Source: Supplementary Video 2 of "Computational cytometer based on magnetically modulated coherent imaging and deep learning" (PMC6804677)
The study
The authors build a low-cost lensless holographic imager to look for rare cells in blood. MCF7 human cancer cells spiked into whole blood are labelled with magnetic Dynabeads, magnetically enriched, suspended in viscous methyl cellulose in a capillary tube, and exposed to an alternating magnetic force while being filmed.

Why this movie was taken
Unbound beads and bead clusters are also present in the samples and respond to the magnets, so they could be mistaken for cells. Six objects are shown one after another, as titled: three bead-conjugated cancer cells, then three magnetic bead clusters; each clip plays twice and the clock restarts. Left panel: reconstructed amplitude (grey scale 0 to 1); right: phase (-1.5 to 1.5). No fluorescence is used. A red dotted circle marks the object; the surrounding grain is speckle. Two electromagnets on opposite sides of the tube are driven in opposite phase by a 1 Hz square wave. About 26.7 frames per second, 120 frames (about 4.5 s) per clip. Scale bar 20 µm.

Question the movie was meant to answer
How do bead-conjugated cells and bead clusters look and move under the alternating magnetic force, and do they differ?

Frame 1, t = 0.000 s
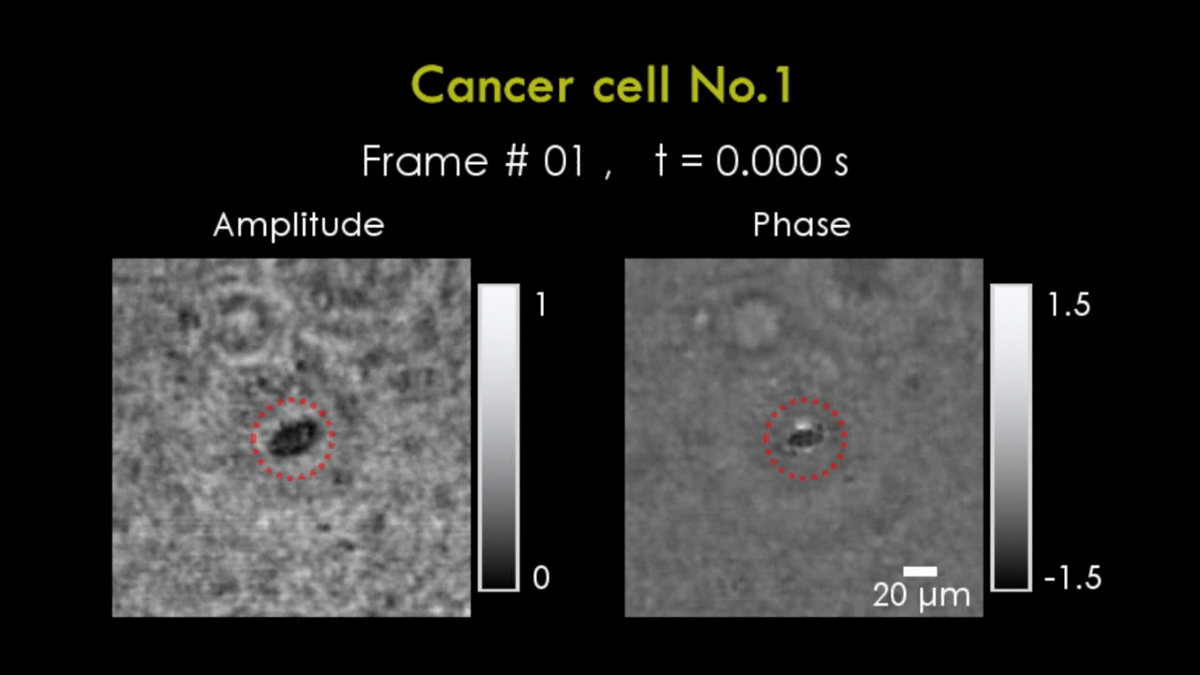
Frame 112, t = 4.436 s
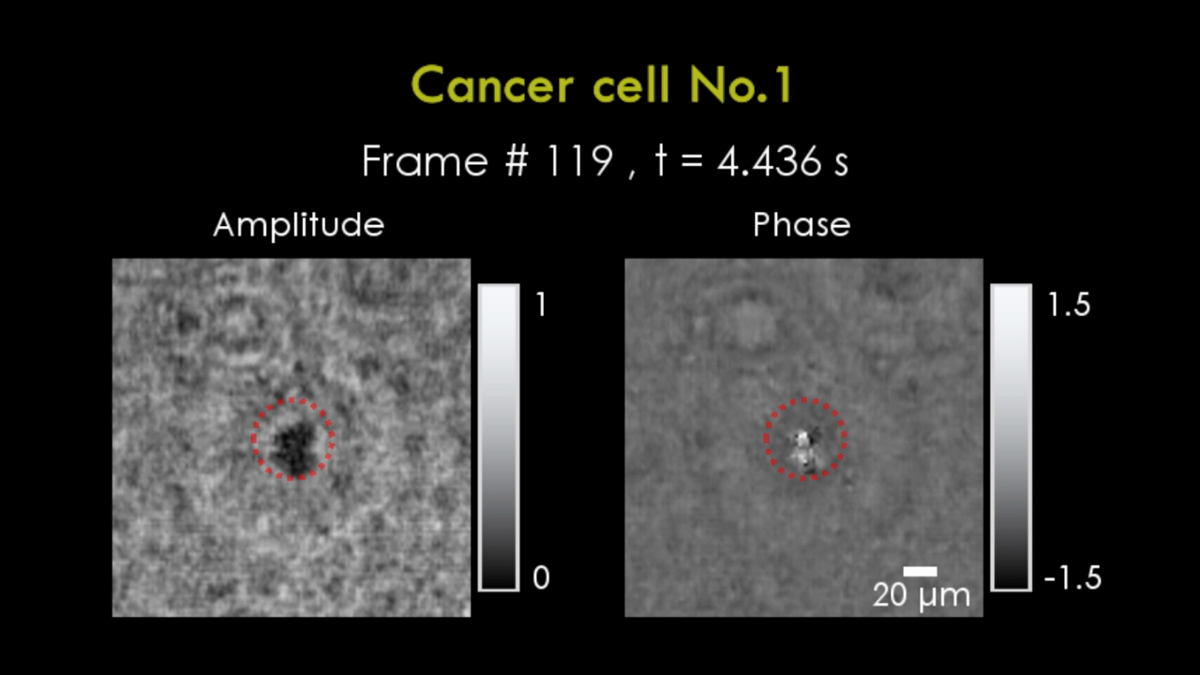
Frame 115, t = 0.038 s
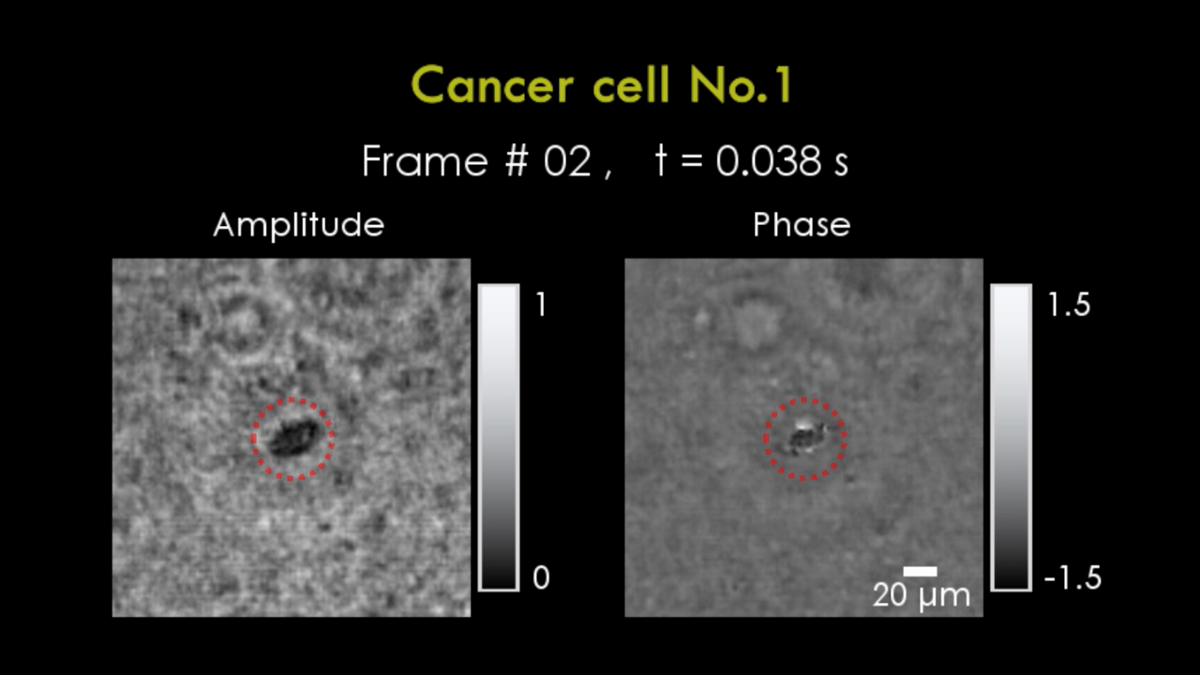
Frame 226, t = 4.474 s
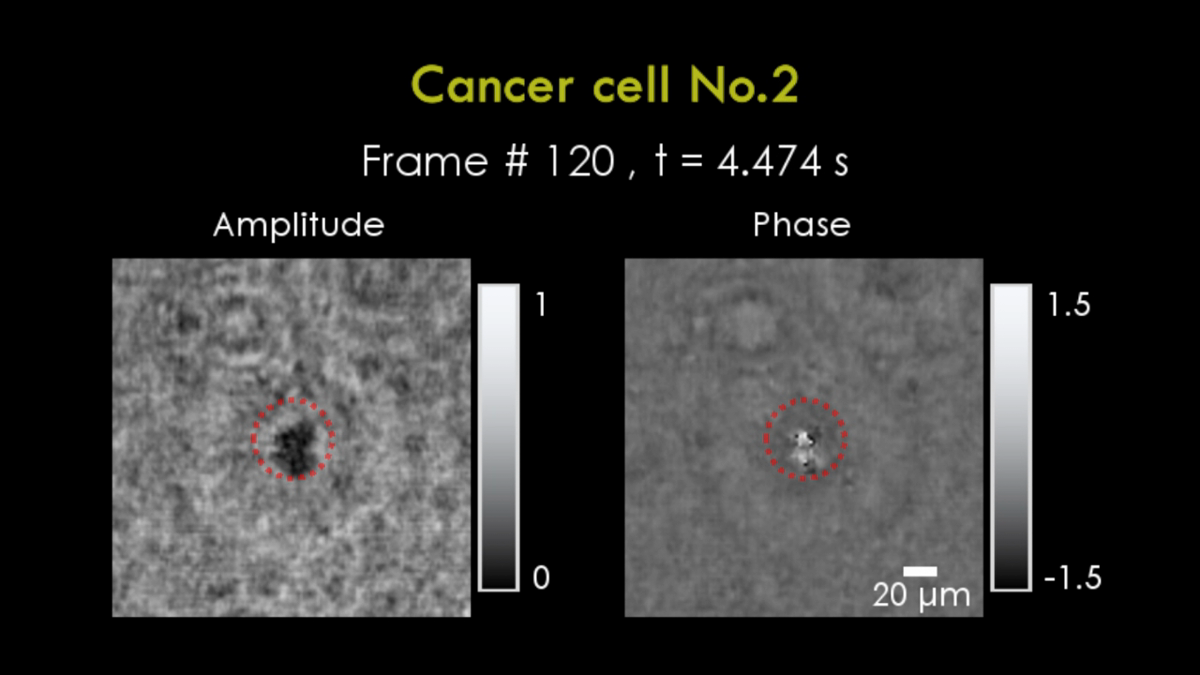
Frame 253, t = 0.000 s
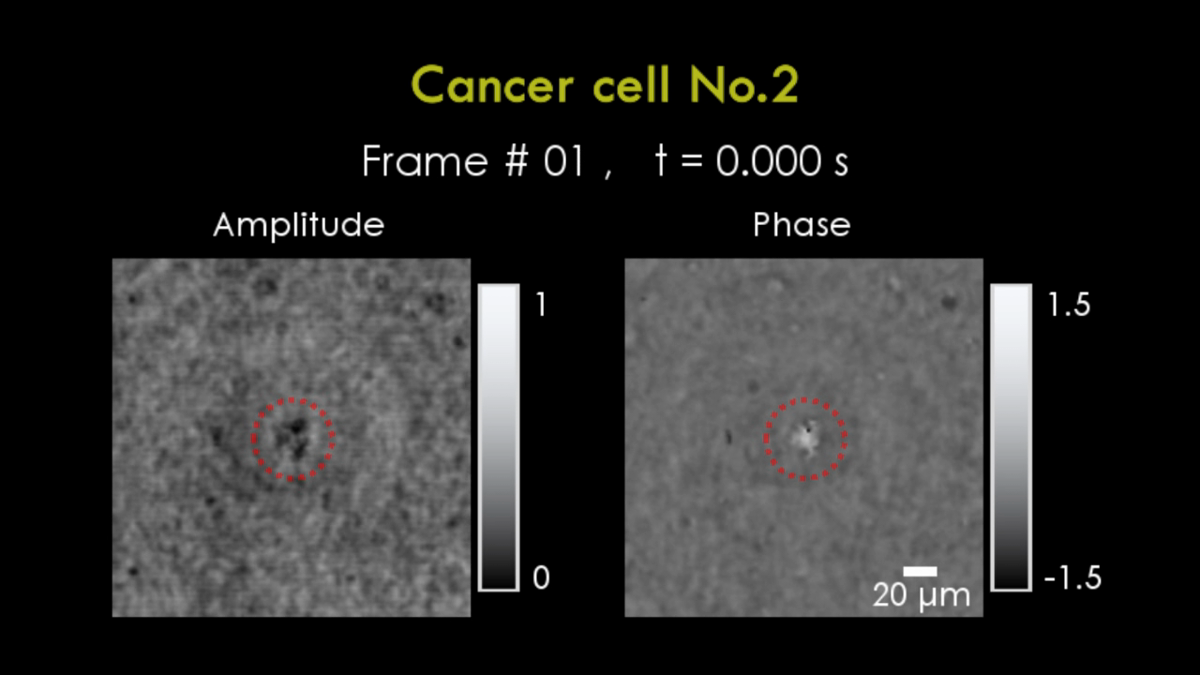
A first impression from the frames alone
One rotational lag may explain both the slow early turn of cell 1 and its weak later rocking. Seen: cell 1 turns about 30° in the first second and 50° by about 2.2 s, then rocks by only about 3°. Bare chains settle about 0.2 s after a switch and swing by 13-14°. Inference: if cell 1 relaxes towards its new pose with a lag of a little over 1 s, a simple first-order response to a 1 Hz square wave would cut a 14° swing to about 3°, close to what is seen. The cell and the chains may therefore follow the same changing field direction, with the bulky cell acting as a low-pass filter. The useful class difference would then be rotational lag, not a different kind of motion. This is rough arithmetic from one cell. It ignores non-linear torque and the pause in the turn, and it assumes the cell meets the same field swing.

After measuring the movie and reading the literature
One lag fits one cell, fails for others
All three bead-coated cells turn into line more slowly and then rock less than bare bead chains, but a single drag lag predicts the rocking size in only one of the three cells, and the slowest-turning cell rocks the most rather than the least.

The proposal fails its key test in two of three cells, so it should be narrowed. The idea was that a single rotational lag explains both the slow first turn of cell 1 and its weak later rocking. If so, the lag fitted to each cell's turn should predict that cell's rocking. Using the same template method on all three cells and the chains' ±7° swing as target, I found agreement for cell 1 (predicted 1.55-2.0°, seen 1.72±0.11° half-amplitude) but about a twofold excess for cell 2 (2.6° against 1.16±0.10°) and a 1.5- to 2-fold excess for cell 3 (2.1-2.84° against 1.42±0.14°). Cell 1, the slowest, rocks the most, the reverse of what a low-pass filter gives. A moment-based measure of cell 3 does agree (1.65-2.19° against 1.89±0.45°), so cell 3 depends on the method.

The movements themselves are real. Cell 1 turns 30° in one second and 53° by 2.25 s, visible by eye and stable over thresholds. It then rocks by 3.4-4.7° in total. Two bare chains swing 13-15° with a response time of 0.06-0.08 s; the third is too faint. All three cells turn more slowly and rock less than those chains. Cell 1 also changes outline as it turns, so part of the turn is rolling.

Other evidence is mixed. A driven model with sine-type magnetic torque reproduces the pause in cell 1's turn (misfit 1.44° against 2.70°). But fits with free amplitude want about ±10°, the transient misfit is as large as the rocking, and the late waveform fits any lag from 0.03 to 2 s.

In Supplementary Video 1, cells and chains lie in one field of view. Only one of four cells clearly trails the seven chains, by 0.14 s; the rest lag 0.02-0.05 s, near the chains' own spread. Bead rows on two cells swing about as far as the chains. A one-second lag is not general.

Drag probably contributes, with 3D rolling, bead arrangement or a smaller local field swing as a second factor. None of these causes was tested: no map of field direction is given and no frequency was varied in these movies. The source paper already says drag slows the cells and that cells roll while chains swing. Friction setting oscillation amplitude is known for colloids, and drag setting rotation period is known for labelled cells. What is left is a set of numbers and a mostly negative test.

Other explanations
1. Weak rocking is mainly geometric (about 30% as the main cause): cells roll in 3D or beads are spread with no single easy axis, so in-plane rocking is small whatever the speed. For: cells 2 and 3 rock less than their lag allows; shape and area change in cell 1; cell 1's aspect and area oscillate at 1 Hz; the paper describes 3D rolling. Against: cell 1's size of rocking needs no geometry term.

2. Early turn and later rocking are unrelated: one-off alignment or bead rearrangement after the stage stops. For: wrong order across 3 cells; clusters 2 and 3 also start out of pose and cluster 3 assembles; filming begins when the stage stops. Against: alignment itself is limited by drag.

3. Different local field swing or depth for each object. It could rescue the single lag: cells 2 and 3 would need about ±3-5° rather than ±7° (inference). Untestable: Fig. S1 maps relative force magnitude of one magnet, not field direction.

4. Tracking artefact: under 5% for the turn. For rocking, methods differ (cell 1: 1.1, 1.7, 2.35°), so sizes carry about 30% method error; template rotation recovers 7.5° for cluster 3.

5. Inertia, named by the paper: negligible at this scale (established physics).

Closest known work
Nearest: PMC6804677 (source, opened): same movie; already states slower cell rotation from drag. Left as new: response times, rocking amplitudes, and the test of whether the first predicts the second (it does in 1 of 3 cells).

PMC5040963 (opened in passages): single dipolar colloids in a viscous medium; oscillation amplitude set by magnetic torque against rotational friction, after a transient. Same principle; differs in particles and biaxial sinusoidal field.

PMC3236752 (opened in passages): magnetically labelled HeLa cells rotate with a period proportional to effective volume. Same drag idea; differs in continuous rotating field.

PMC4728338 (opened in passages): magnetic wires in cells switch from synchronous to hindered rotation at a critical frequency. Same torque-drag competition, different object.

PMC4264372 (search result only, not opened): asynchronous bead rotation period proportional to viscosity.

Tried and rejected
A check returned nothing (registration too slow; replaced by). Whole-image registration: biased to zero by static speckle; replaced by thresholded template rotation. Oriented line filter on cells: locks on edges, used only for chains. Moments for cluster 2 and cell 2: unstable or round. Phase of cell 1 angle against its vertical motion (0.298±0.021 and 0.363±0.006 s): taken at face value implies a lag shorter than 1 s, but the magnet rise time is unknown, so not decisive. Late waveform shape: cannot separate tau 0.03-2 s in cells. First Video 1 timing was contaminated by drift; redone with drift removed, which weakened my earlier statement that three of four cells lag. Small-chain angles in Video 1 are wrapped at 180° and cell moments follow bead layout, so cell swing there was judged by eye.

